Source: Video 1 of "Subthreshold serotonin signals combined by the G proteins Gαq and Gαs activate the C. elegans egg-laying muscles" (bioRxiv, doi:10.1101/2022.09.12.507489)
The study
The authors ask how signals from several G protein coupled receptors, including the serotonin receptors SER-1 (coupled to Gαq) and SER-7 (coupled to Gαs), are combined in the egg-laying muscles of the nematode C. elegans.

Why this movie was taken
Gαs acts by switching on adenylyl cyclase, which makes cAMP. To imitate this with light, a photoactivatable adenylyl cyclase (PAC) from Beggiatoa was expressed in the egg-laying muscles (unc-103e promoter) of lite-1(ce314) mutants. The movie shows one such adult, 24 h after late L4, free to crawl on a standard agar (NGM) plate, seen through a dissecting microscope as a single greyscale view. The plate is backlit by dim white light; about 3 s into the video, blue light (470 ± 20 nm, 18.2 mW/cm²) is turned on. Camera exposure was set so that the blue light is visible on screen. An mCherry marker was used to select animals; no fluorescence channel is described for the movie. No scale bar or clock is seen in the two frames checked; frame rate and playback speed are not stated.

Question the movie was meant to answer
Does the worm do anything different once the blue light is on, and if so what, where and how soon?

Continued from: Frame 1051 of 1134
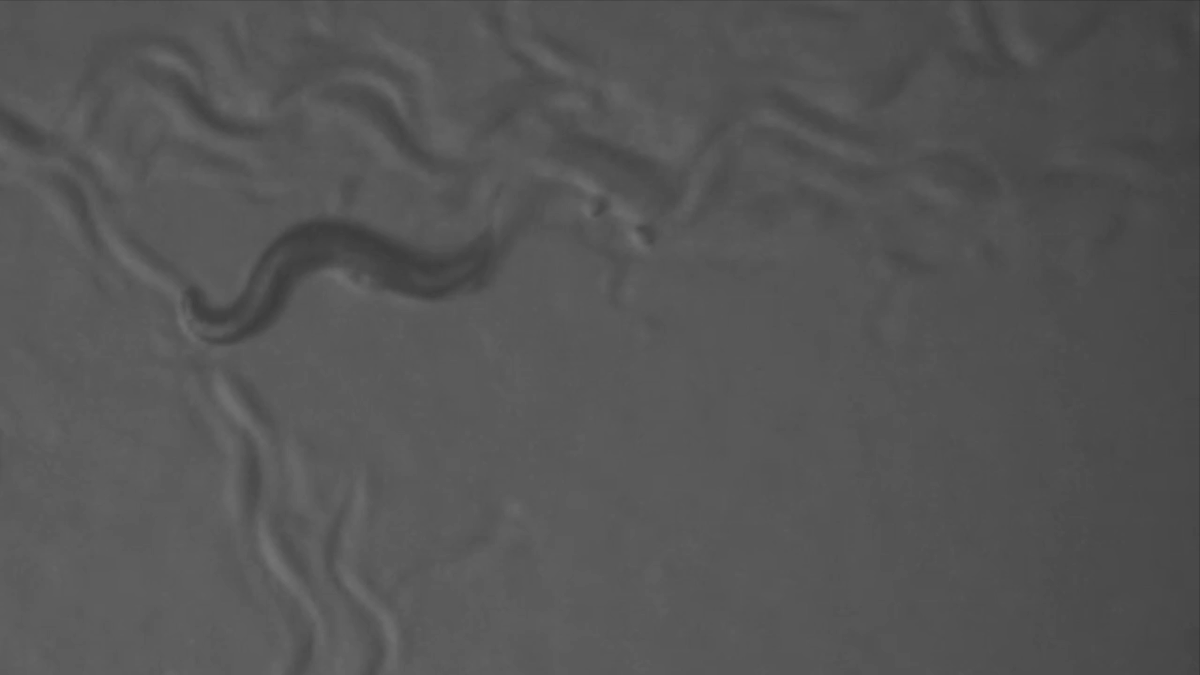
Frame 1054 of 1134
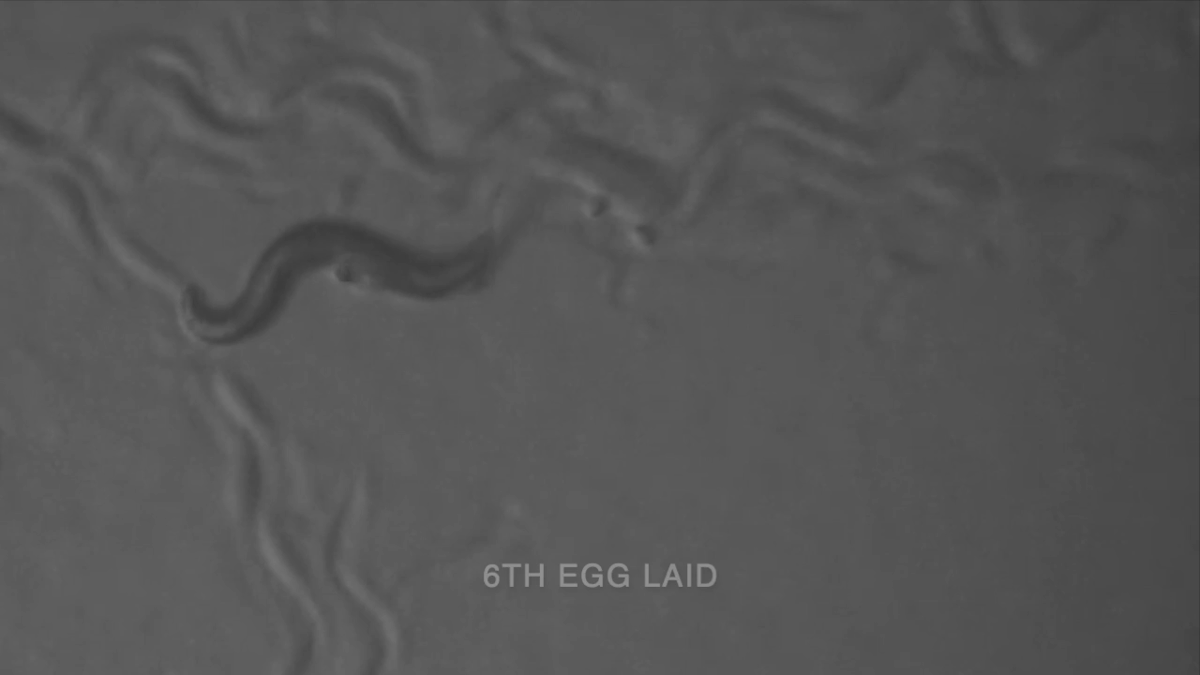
The egg-laying muscles expel a sixth egg about 294 frames after the fifth, ending the longest wait so far. A dark-centred body appears at the mid-body flank within two frames, then stays put, just headward of the pale body left from earlier laying. So the response had neither stopped nor run out of eggs about 940 frames into the light, or some 31 s if playback is real time. My last note's slowing remains possible, but one long gap can't establish it; delivery of the egg to the vulva could have set the delay.

As with egg five, the sudden release fits a brief, coordinated contraction, probably a calcium spike that elevated cAMP makes more likely but does not time. The head stays hooked and the bends keep their shape while the worm is still creeping forward, so this egg too comes out on the forward run that followed a reversal. In other work vulval muscle activity is phased with the body bends of crawling (PMC5142809), which could help set the moment of release. Six eggs after light onset and none seen before it favour a light-driven response, but controls must exclude a natural bout.

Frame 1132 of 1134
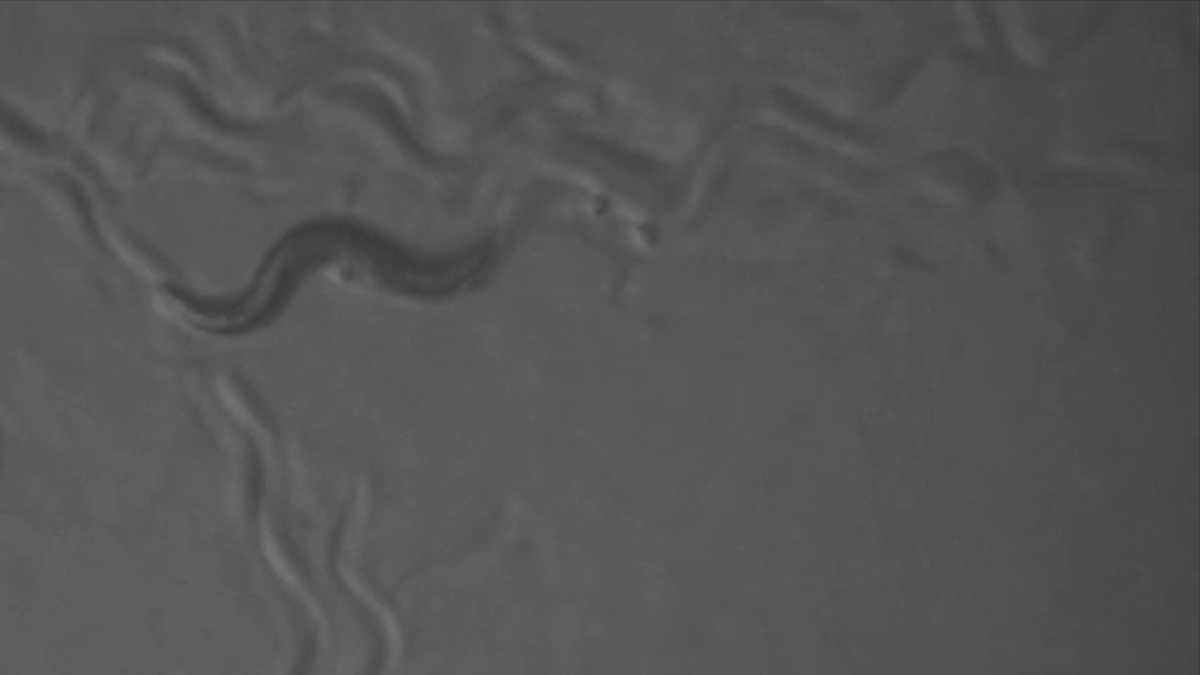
The egg-laying muscles add no visible seventh egg in these 78 frames, so the worm ends with six, all laid after light onset. The light is still on, and this wait is shorter than any earlier gap between eggs, so it doesn't show that the cAMP drive has faded. The pale cluster at the mid-body flank keeps its place.

Forward creeping stops within a few frames of egg six and the mid-body then holds its bends to the end, over two seconds, longer than the brief VC-related slowing known from other work. The head unhooks over about the first 40 frames and reaches toward the old track, then nearly stops. The dorsal head and neck muscles probably relax as their ventral partners shorten, so the hook was more likely exploratory than the committed new heading I suggested earlier.

Overall, the first egg came about 135 frames into the light and the sixth about 940, so laying spread irregularly over some 27 s if playback is real time. That fits muscle cAMP promoting laying without setting its rhythm; the intact HSN neurons may still contribute, and only controls can exclude a natural bout.

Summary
Egg laying needs the vulval and uterine muscles to contract together and push fertilized eggs through the vulva. Normally HSN neurons start bouts, partly with serotonin acting through SER-1/Gαq and SER-7/Gαs. Here, light-activated PAC bypasses the neurons and receptors, and should raise cAMP directly in the muscles.

Before blue light the worm glides forward, pauses and begins a small reversal, and no egg is seen. Light arrives between frames 112 and 115; that reversal carries through light onset and then stops, with no startle or immediate egg. Six eggs follow, at about frames 249, 337, 479, 595, 759 and 1053, and no seventh by frame 1132. At about 30 frames per second, laying spans roughly 4.5–31 s of light. Probably cAMP makes calcium entry and contraction more likely, while egg delivery and muscle excitability set each expulsion. cAMP and calcium were not measured.

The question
Partly answered. Once the light is on, the worm lays six eggs through the mid-body vulva; none was seen in the roughly 112 frames before. The first takes about 135 frames, perhaps 4.5 s. Frames 112–118 show light onset without an immediate response, 262 shows the first egg, and 397, 601, 766 and 1054 show later output. Captions help with the count where eggs four and five lie almost together.

What, where and how soon are therefore clear for this worm. Six eggs in about 27 s is denser than a typical natural active state of 3–5 eggs in about 2 min (PMC5142809), which favours the light as the cause. It is not proof: the baseline is short, HSN is intact, and this is one animal. Light-without-PAC and PAC-without-light controls are needed.

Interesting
1. Expulsion is abrupt and irregular under continuous light: each egg comes out within a few frames. Steady cAMP may permit phasic contractions without timing them. Moderately confident; image calcium in the vulval muscles during PAC activation, with HSN present or ablated.

2. Gaps are about 88, 142, 117, 163 and 294 frames, so they tend to lengthen, though unevenly. The response could be desensitizing, the uterus running low near the vulva, or a bout ending. Low confidence with five gaps; count uterine eggs before and after, measure cAMP with a sensor, and vary the light duration.

3. Five of the six eggs come out while the worm is crawling forward, none during a reversal; eggs five and six each come on the forward run after one. Forward crawling fills a bit under half of the light period in which it could be measured, so this could be chance. In other work vulval muscle activity is phased with body bends (PMC5142809), so cAMP may make the muscles readier to answer input from the crawling circuit. Low confidence; score many PAC worms for body-bend phase at each egg.

4. After eggs one, four, five and six the worm slows to about half speed or stops within about a second, but after egg two it speeds up. VC neurons slow crawling only briefly around release, so the longer halts need another cause or are ordinary pauses. The slowing is clear, its link to laying weak; track worms with VC silenced, and no-PAC worms under the same light.

